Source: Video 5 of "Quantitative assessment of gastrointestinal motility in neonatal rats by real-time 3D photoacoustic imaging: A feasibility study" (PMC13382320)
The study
The authors use real-time 3D photoacoustic imaging (pulsed laser light in, ultrasound out) to film the stomach and intestine of living, healthy Sprague-Dawley rat pups, 2–3 days old, under isoflurane and lying prone, and test whether gut movement can be measured from the volumes.

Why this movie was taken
It is the time window used to follow one cluster of contrast agent inside the intestine. The pup was given 100 µL of diluted India ink by oral gavage; imaging started about 10 min later. Brightness is photoacoustic amplitude at 750 nm, i.e. optical absorption, mostly ink in the gut lumen. Single greyscale panel, apparently a maximum projection of each volume of the abdomen. The white box appears to mark the region of the tracked cluster. Volumes were taken at 10 Hz (0.1 s apart); the printed clock runs from 270.40 to 274.80 s, apparently counted from the start of a 360 s recording. No scale bar; the system's field of view is 20 × 20 × 10 mm.

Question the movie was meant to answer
Does the ink cluster in the box change position or shape over these seconds, and if so in what direction and how fast?

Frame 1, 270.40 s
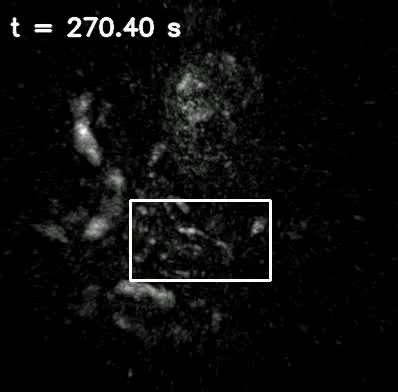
A newborn rat's gut is moving ink-stained contents from stomach to intestine, and photoacoustic signal marks mainly where that ink sits in the lumen rather than the wall itself. From other work, smooth muscle in the wall is paced by slow waves from interstitial cells of Cajal, while enteric neurons coordinate contraction behind a bolus with relaxation ahead of it. Segmental contractions instead squeeze contents back and forth to mix them. Both patterns are still maturing at 2–3 days, and anaesthesia slows gut motility markedly, at least in mice (PMC7966380). The experiment asks whether one ink cluster is carried along or reshaped over about four seconds.

Roughly a quarter of an hour after gavage, the stomach has already emptied some ink: the large, rounded, grainy area is probably the stomach with dilute ink and milk, while denser ink fills short sausage-shaped stretches of bowel beside and beyond it. The dim gaps between these stretches could be contracted lumen, ink-free contents, or loops dipping out of good view. Within the box, ink is sparse, with scattered small patches and a separate compact patch near the far edge. A thin streak with a fainter, curved tail crosses the middle; it could be ink in a narrow lumen or a mesenteric blood vessel, since haemoglobin also absorbs at 750 nm. Which of these is the tracked cluster, and whether it is moving, one volume cannot tell.

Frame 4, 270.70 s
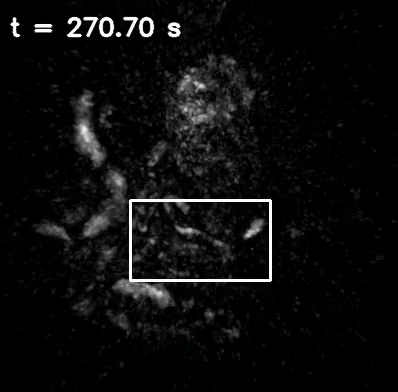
The ink patch near the far edge of the box is the first contents here to change clearly, making it the likeliest tracked cluster. Over 0.3 s it goes step by step from a faint compact spot to a brighter, slanted spindle, its leading end reaching inward toward the thin streak by about 0.4 mm if the panel spans the full 20 mm field. Ink is probably being squeezed along a narrow lumen by the wall behind it, or filling a segment that has just relaxed; the wall itself is unseen, so neither is proven.

The streak barely shifts, so the whole abdomen sliding sideways would not explain this. Yet several ink-filled loops outside the box also change slightly in outline, and faint patches appear beyond them, which suggests that breathing is tilting or lifting bowel in depth. That could brighten and stretch the patch without transport. Continued inward travel would favour propulsion; a return would favour breathing or back-and-forth mixing.

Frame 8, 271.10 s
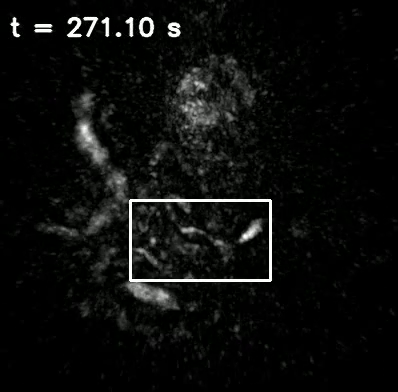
The ink patch keeps lengthening inward: its inner tip advances step by step by roughly 0.4 mm up to 271.00 s (if the panel spans 20 mm), while its outer end barely moves and its total signal rises. A narrow lumen filling or being stretched fits this better than a bolus carried along whole. In the last 0.1 s the patch slips back outward slightly, but so do its neighbours, so this is not a return of the ink itself.

That last step is shared: the central streak, stomach, flank loop and the loop just beyond the box all shift outward together by about 0.04–0.15 mm, probably with a breath. The loop beyond the box had already begun to change, losing its trailing end while its front inches outward, as if its rear were being squeezed or dipping from view. The loop on the opposite flank thins and lengthens, perhaps as its lumen narrows. A new streak over 1 mm long brightens within the same 0.1 s as the shared step, which suggests a loop tilting into view with the breath more than ink flowing that fast.

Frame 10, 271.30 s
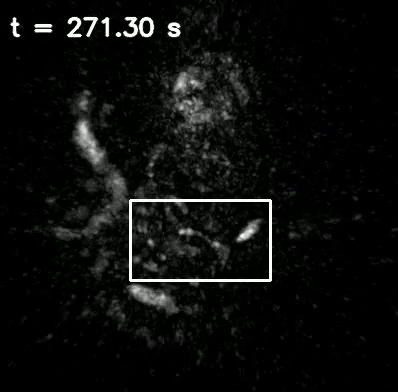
The abdomen now seems to be shifting largely as a unit, so this interval gives little evidence for ink transport. The patch slides about 0.1 mm inward (if the panel spans 20 mm), but the central streak moves similarly in the same direction, as does the long flank loop, and the stomach's grainy contents shift that way too, perhaps further. The patch's extra movement relative to the streak is therefore close to nil. A breath or slight body movement is probably carrying these organs together, while the loop beyond the box drifts away from it by about 0.2 mm.

The short streak that flashed up last time has broken into scattered spots within 0.1 s, supporting a loop crossing briefly into view. The thin side loop has also shortened and widened again, so my earlier reading of a narrowing lumen now looks doubtful. The long flank loop looks more continuous across its former dim gap, so that gap was probably not a lasting tight contraction; refilling or a change in depth could have closed it.

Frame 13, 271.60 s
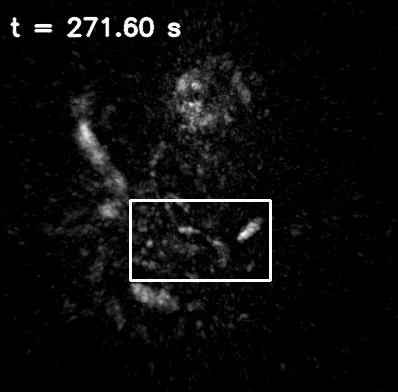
The strongest change is now in the long flank loop, outside the box. Its lower limb goes from a continuous, tapering ink trail to a compact, brighter pocket beside the bend in 0.3 s: the far end fades first, then a dim gap opens at the bend as the pocket brightens. Local squeezing could gather ink this way, but the visible end would have to retreat over 2 mm (if the panel spans 20 mm), very fast for anaesthetised neonatal gut. Tilting of the limb in depth, perhaps with breathing, is more likely. The gap closing and reopening within a second fits that too.

The ink patch in the box hardly moves, and the central streak also nearly holds its place, so the earlier inward advance has stalled. The patch has not returned either, which leaves its earlier shift unlike a simple quick oscillation. A fainter spot now persists below it, probably a neighbouring loop entering view. The stomach stays nearly in place, its grainy contents thinning around a darker centre.

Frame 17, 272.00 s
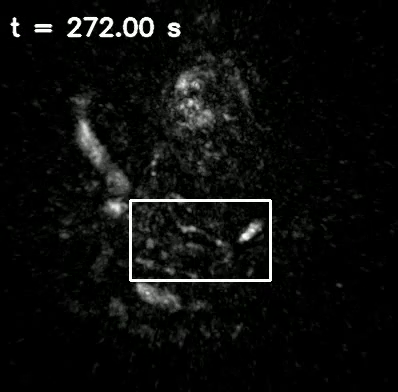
The abdomen rests almost still for 0.3 s, then much of the bowel shifts together within the last 0.1 s, most likely with a breath or body movement. In that step the ink patch moves back outward by about 0.1 mm (if the panel spans 20 mm), but the central streak and the loop just beyond the box move the same way by a similar amount. The patch therefore shows no clear transport of its own and keeps its spindle shape. The streak's curved tail fades as it shifts, while a fainter line of spots near the box's lower margin becomes clearer, which fits loops tilting in depth.

The pocket below the bend of the long flank loop behaves differently: it creeps about 0.4 mm toward the bend throughout the interval, starting before the shared step, and brightens. Slow local squeezing could gather ink there, though continued tilting of that limb remains possible.

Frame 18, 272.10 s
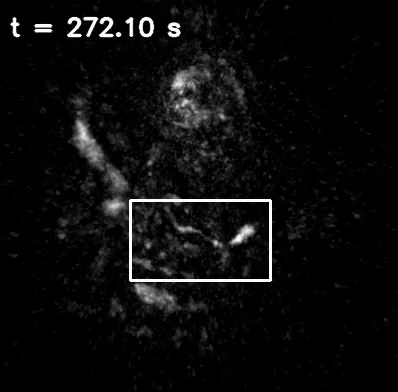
Much of the abdomen swings back within 0.1 s, reversing the last shared step. Similar inward recoils came at about 270.4–270.5 s and 271.2–271.3 s, so these jerks recur roughly every 0.8 s, as expected of breathing rather than of irregular body movement. The central streak, flank loop and loop beyond the box shift together by roughly 0.1–0.2 mm (if the panel spans 20 mm), and the stomach slightly more.

The ink patch goes further, about 0.4 mm inward, closing its gap to the streak's near end. Both ends move while its length and slant are kept, so it now looks carried whole rather than stretched or filled. This is its clearest movement of its own so far. Still, an excess of about 2 mm/s comes within a single breath-linked step, and a mobile loop swinging further than its neighbours could produce it; only holding the new position would favour transport.

The streak's curved tail reappears, supporting tilt in depth. The pocket below the flank bend follows the recoil only in part: the limb above shifts further than the pocket does, so the pocket still gains about 0.1 mm on the bend and its slow creep is not undone.

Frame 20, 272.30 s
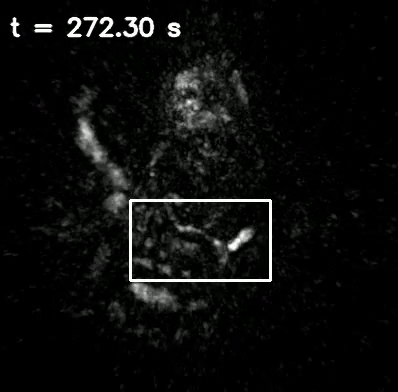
The ink patch passes the test set last time: it keeps its new position and goes on travelling inward along its own long axis in two similar steps. If the panel spans 20 mm, its leading tip advances about 0.3 mm in 0.2 s and its outer end about 0.2 mm, so the patch is carried along with perhaps slight stretching.

The central streak barely moves, while the stomach and long flank loop drift nearly 0.2 mm the opposite way, so a shared body shift cannot explain the advance. The patch also brightens toward its leading end, as if ink were gathering there, though tilt in depth could contribute. Transport by contraction behind the ink is now better supported, though its loop could still be swinging independently.

The pocket below the flank bend dims and rounds, yet keeps creeping: it gains a further 0.2–0.3 mm on the bend relative to the limb above. The dimming gives no sign of ink being concentrated there, but the steady approach through the breath continues.

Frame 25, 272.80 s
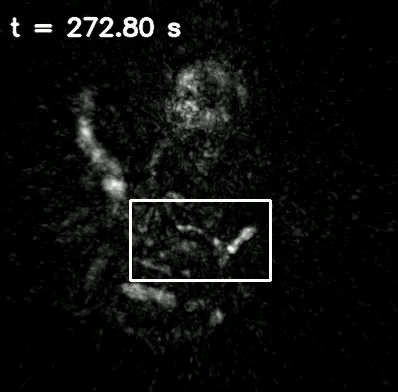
The ink patch stops advancing but keeps its new position for half a second, so the earlier step was not a quick swing that springs back. Its inner tip stays within about 0.2 mm (if the panel spans 20 mm) and the central streak is just as still. The patch dims and narrows gradually in the middle, leaving a compact bright bead at the inner tip and a broader outer part. A local contraction may be splitting the ink, although a slight tilt could also thin it.

The flank loop now shows the clearer movement. Its pocket creeps on by about 0.75 mm, closes the dim gap, brightens by about half and becomes the bright lower end of the limb above, which itself moves only about 0.1 mm. An advance of some 1.5 mm/s that neither pauses nor reverses favours ink being squeezed along this lumen, though tilt could add to the brightening. The loop beyond the box lengthens by about 0.5 mm at its flank-side end only, and a spot past its other end brightens steadily, from ink arriving or bowel rising into view.

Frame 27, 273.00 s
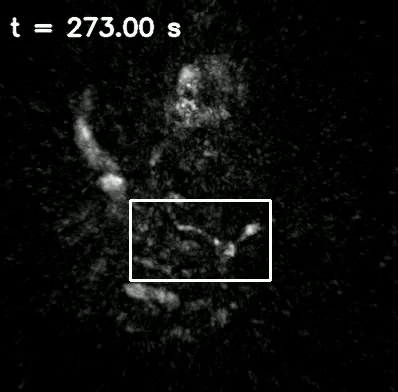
The ink patch is now nearly cut in two, perhaps because circular muscle is narrowing its middle. The waist seen last time thins further, then becomes a dim gap by 273.00 s. The inner bead stays nearly put, dimming and rounding, while the outer end extends outward by about 0.2 mm (if the panel spans 20 mm). Ink parting on both sides of a pinch looks more like segmentation, which mixes, than one-way propulsion. In isolated mouse intestine, contractions paced by slow waves recur about 37 times a minute (PMC7817771), so narrowing over under a second is plausible. The central streak holds still, which argues against a whole-body shift. However, the patch's summed signal falls by about a fifth as the gap forms, so not all the ink has simply moved aside, and local bending in depth could be hiding the middle.

The flank loop drifts outward by about 0.1 mm and its pocket by about 0.2 mm, so roughly half of the pocket's movement is still its own. The stomach's outer rim fades, and the spot that had been brightening beyond the box spreads and dims, so lasting ink arrival there looks unlikely.

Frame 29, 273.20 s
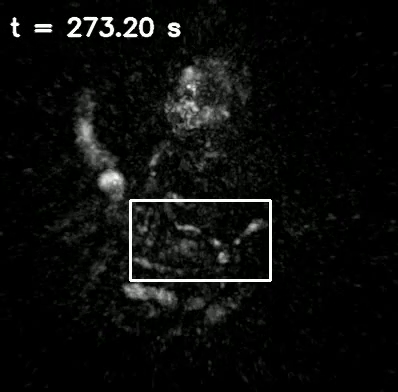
The ink's two halves now move apart, as they would if circular muscle were pinching between them. The inner bead travels about 0.5 mm in two similar steps, inward along the patch's long axis (if the panel spans 20 mm). The outer part stretches and shifts outward by roughly 0.15 mm, and its inner tail pinches off as a tiny bead, perhaps ink left behind in the narrowed segment. The near end of the central streak, less than 1 mm away, stays put, so a shared body movement cannot explain this.

Opposite movement of the halves favours segmental squeezing over transport of one intact cluster. Still, their combined signal falls by over a third in 0.2 s, and the link within the central streak fades at the same time. Local bending or tilt in depth must therefore be hiding some of the signal, and could help to break up the ink.

The flank pocket rounds up at the lower end of its limb and creeps only about 0.1 mm further, much of it shared with the limb.

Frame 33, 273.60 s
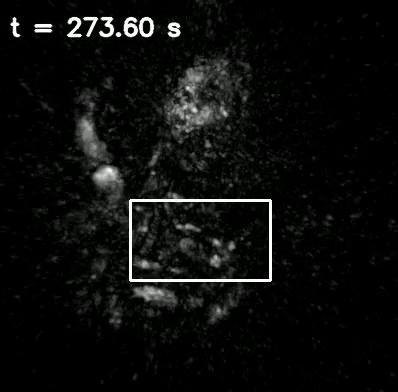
The remaining ink is carried inward again and then halts, while its outer part disappears. The inner bead and the tiny bead behind it move together by about 0.35 mm in 0.2 s (if the panel spans 20 mm), keeping their spacing, then rest in place. The central streak stays still, so this is not a whole-body shift. The outer part drifts slightly outward as it fades, and is gone within that same 0.2 s.

Segmentation should leave ink on both sides of a pinch, so this loss weakens my earlier reading. The tiny bead brightens but seems too small to have taken all that ink; the outer segment more likely dipped in depth, though emptying outward is possible. Motion of a loop could therefore explain both the beads' shift and the loss.

Near the box's lower margin, the faint line parts into two pieces, and the loop beyond loses about 0.5 mm at its flank-side end, undoing its earlier lengthening. The flank pocket creeps another 0.3 mm up its limb while the lower end of the limb's own ink fades back ahead of it. Since 271.60 s the pocket has covered about 2 mm in 2 s, through several breaths and without a clear return. Breathing does not explain that; ink being pushed along the lumen, here toward the limb's stomach end, fits better.

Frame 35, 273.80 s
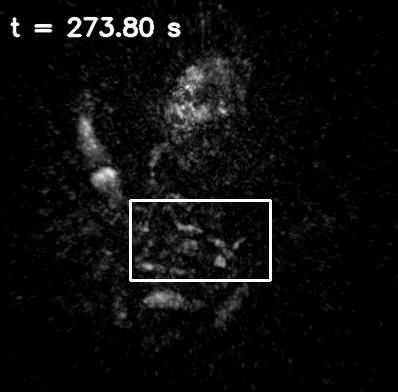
The lower bowel slides outward together, carrying the boxed ink with it, most likely as part of a breath or body movement. If the panel spans 20 mm, the inner bead moves back by about 0.2 mm, and the near end of the neighbouring streak and the line along the box's lower margin shift similarly. The loop beyond the box goes further, roughly 0.4–0.5 mm in two similar steps. The rest of the central streak, the stomach and the flank limb barely move, and the flank pocket drifts slightly the other way, so the movement is regional, as it would be for mobile loops.

The tiny bead lengthens outward into a slanted spindle, with its tip about 0.5 mm further out, resembling the patch's original outline. Part of the lost outer ink has probably tilted back into view, though ink flowing outward could look similar. This favours the depth dip over emptying, and weakens the case for sustained inward transport. The two pieces at the lower margin are also less clearly parted, so that break looks temporary.

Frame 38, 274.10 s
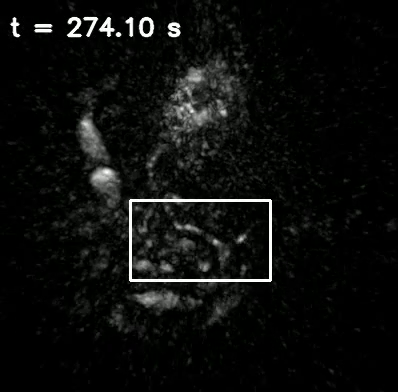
The ink bead breaks away from its surroundings and runs inward, most likely carried along the lumen that curves beneath the streak's tail. Only the first 0.1 s is largely shared: the central streak and the loop beyond the box recoil inward by about 0.15 mm (if the panel spans 20 mm), as after each earlier breath, and the bead goes about 0.3 mm. In the next 0.2 s the bead covers a further 0.5 mm, its largest step last, while that loop moves only about 0.1 mm and the stomach, flank limb and streak stay nearly still. The outer piece along the lower margin runs about 0.4 mm the same way in that time, so ink at two points of the same stretch seems to be moving, which a swing of all the lower loops cannot explain.

The ink spindle instead shifts about 0.4 mm outward, away from the bead and against the shared recoil, and shortens into a bright spot. Circular muscle squeezing between them could push ink both ways, though two loops moving independently would look similar. The bead also dims on its last step, suggesting a depth change or ink spreading out.

The lower-margin line has parted again into two rounder pockets, so calling that break temporary was premature; recurrent narrowing or tilt could cause it. The central streak joins its curved tail, so its earlier gap was no lasting break.

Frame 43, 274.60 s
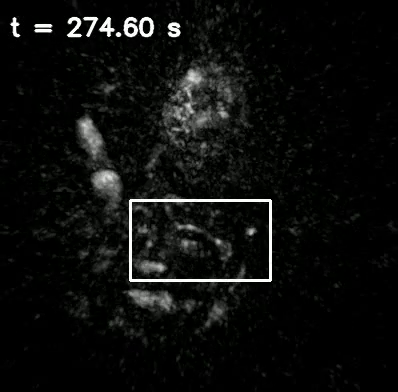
The ink bead below the streak's tail runs inward until it meets the lower-margin pockets, which join into one trail. It covers about 1 mm in the first 0.1 s (if the panel spans 20 mm), dimming on the way, and by 274.30 s it is no longer separate. The bright area of the joined trail equals that of the bead and two pockets before they met, so a merger fits better than the bead simply fading. The trail then shortens from about 2 mm to 1.3 mm while its total signal stays within a few per cent and its average brightness rises by about a tenth, as if contents were collecting in one segment. Around 10 mm/s is far above the ink's earlier pace, so ink jetting through relaxed lumen seems likelier than a contraction wave moving that fast, though a swinging loop could contribute.

The spot left by the spindle moves about 0.6 mm the other way, fastest at first, then slowing. The central streak stays put, so a shared body shift cannot explain the separation. The loop beyond the box drifts inward only about 0.3 mm. The pockets' rapid joining argues against a sustained constriction there.

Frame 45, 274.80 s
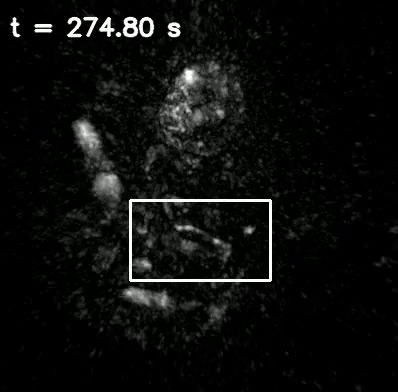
The lower-margin ink trail shortens and shifts inward, and it now loses ink from view: its total signal halves within 0.2 s, although what remains is almost as bright as before. That ends the collecting phase, in which signal had been kept. If the panel spans 20 mm, the trail shrinks from about 1.3 to 0.9 mm, mostly in the last 0.1 s, when its trailing end retreats about 0.6 mm. The trailing end going first would suit ink emptying onward into an unseen segment, but a loop tilting in depth could look similar.

A breath adds a little: the stomach, central streak, loop beyond the box and far-edge spot recoil the same way by about 0.15 mm in the last step, the sixth such recoil, 0.8–1.0 s after the one before. The flank pocket instead slips back about 0.2 mm down its limb and dims, so its earlier climb is not continuing.

Over the whole sequence, the leading ink follows one curved path inward, first in a patch, then as a bead, then joined to the lower-margin ink, in fits and starts, while a small remnant goes back the other way. Because pieces also split, fade and merge, one projection cannot prove what drove them.

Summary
Gut smooth muscle, paced by interstitial cells of Cajal and coordinated by enteric neurons, normally either propels contents or squeezes them back and forth to mix them. Here the wall is unseen, so ink in the lumen reports its action only indirectly. From 270.40 to 271.10 s, the ink patch at the far edge of the box brightened and lengthened inward into a spindle. It stalled to about 272.0 s, then advanced along its own axis (272.1–272.3 s) while the central streak lagged or stayed still. It held its new position to 272.80 s, thinned in the middle, and was nearly divided by 273.00 s. By 273.60 s an inner bead had travelled further and the outer part had vanished. The bead swung out briefly with a breath, then ran on inward beneath the streak's tail (273.9–274.2 s) and merged with the lower-margin ink. The joined trail first shortened without losing signal, then lost half of it by 274.80 s. A small remnant went back outward. Throughout, the abdomen jerked out and back every 0.8–1.0 s, about 70 times a minute, as expected of breathing.

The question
Yes, in position and shape. The ink moved inward, obliquely away from the stomach side, then curved along the box's lower margin toward the flank. If the panel spans 20 mm, the leading ink covered about 2.7 mm by 273.60 s and about 4.4 mm of curved path by 274.20 s, averaging roughly 0.8 and 1.2 mm/s. Movement was stepwise: pauses, steps of a few mm/s, and one near 10 mm/s just before merging. Frames at 270.40, 272.30, 273.20, 273.60, 274.10 and 274.30 s show this best, with the central streak as a nearly still reference. Breaths shifted tissue by only about 0.1–0.5 mm and recoiled, so they cannot account for the net travel. In the authors' full recording ink fills and empties this same curved channel repeatedly, which supports one continuous lumen. Whether muscle drove each step is unproven, because loops also tilted, and single steps should not be read as wall speeds.

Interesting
The ink patch narrowed, split and separated (272.80–273.20 s). From about 273.7 s a remnant travelled outward steadily, about 1.2 mm in 1 s, nearly back to the starting place, while the bead ran the other way. This could be segmental squeezing with part of the ink sent back, or a loop bending in depth; signal was lost during the split, so some depth change is likely. Confidence is moderate. Tracking ink volume in 3D, searching all 360 s for repeats, and blocking contraction with atropine would help.

The central streak stayed nearly fixed while ink moved less than 1 mm away. It is probably a mesenteric blood vessel: in the six-minute recording its brightest part varies by only about 11%, against 55–77% in ink-filled bowel, and it belongs to a thin, branching, persistent pattern. Haemoglobin also absorbs at 750 nm. Confidence is moderate. Multi-wavelength unmixing or a pre-gavage scan would decide.

The flank pocket climbed about 2 mm in 2 s (271.60–273.60 s) round its bend and up the limb toward the stomach end, through several breaths, then paused and slipped back slightly. This may be contents pushed backward for mixing, if that limb is upper small intestine, which is a guess; tilt could contribute to its brightening. Confidence is moderate for the movement and low for the cause. Respiratory gating, depth-resolved tracking and simultaneous ultrasound of the wall would test it.

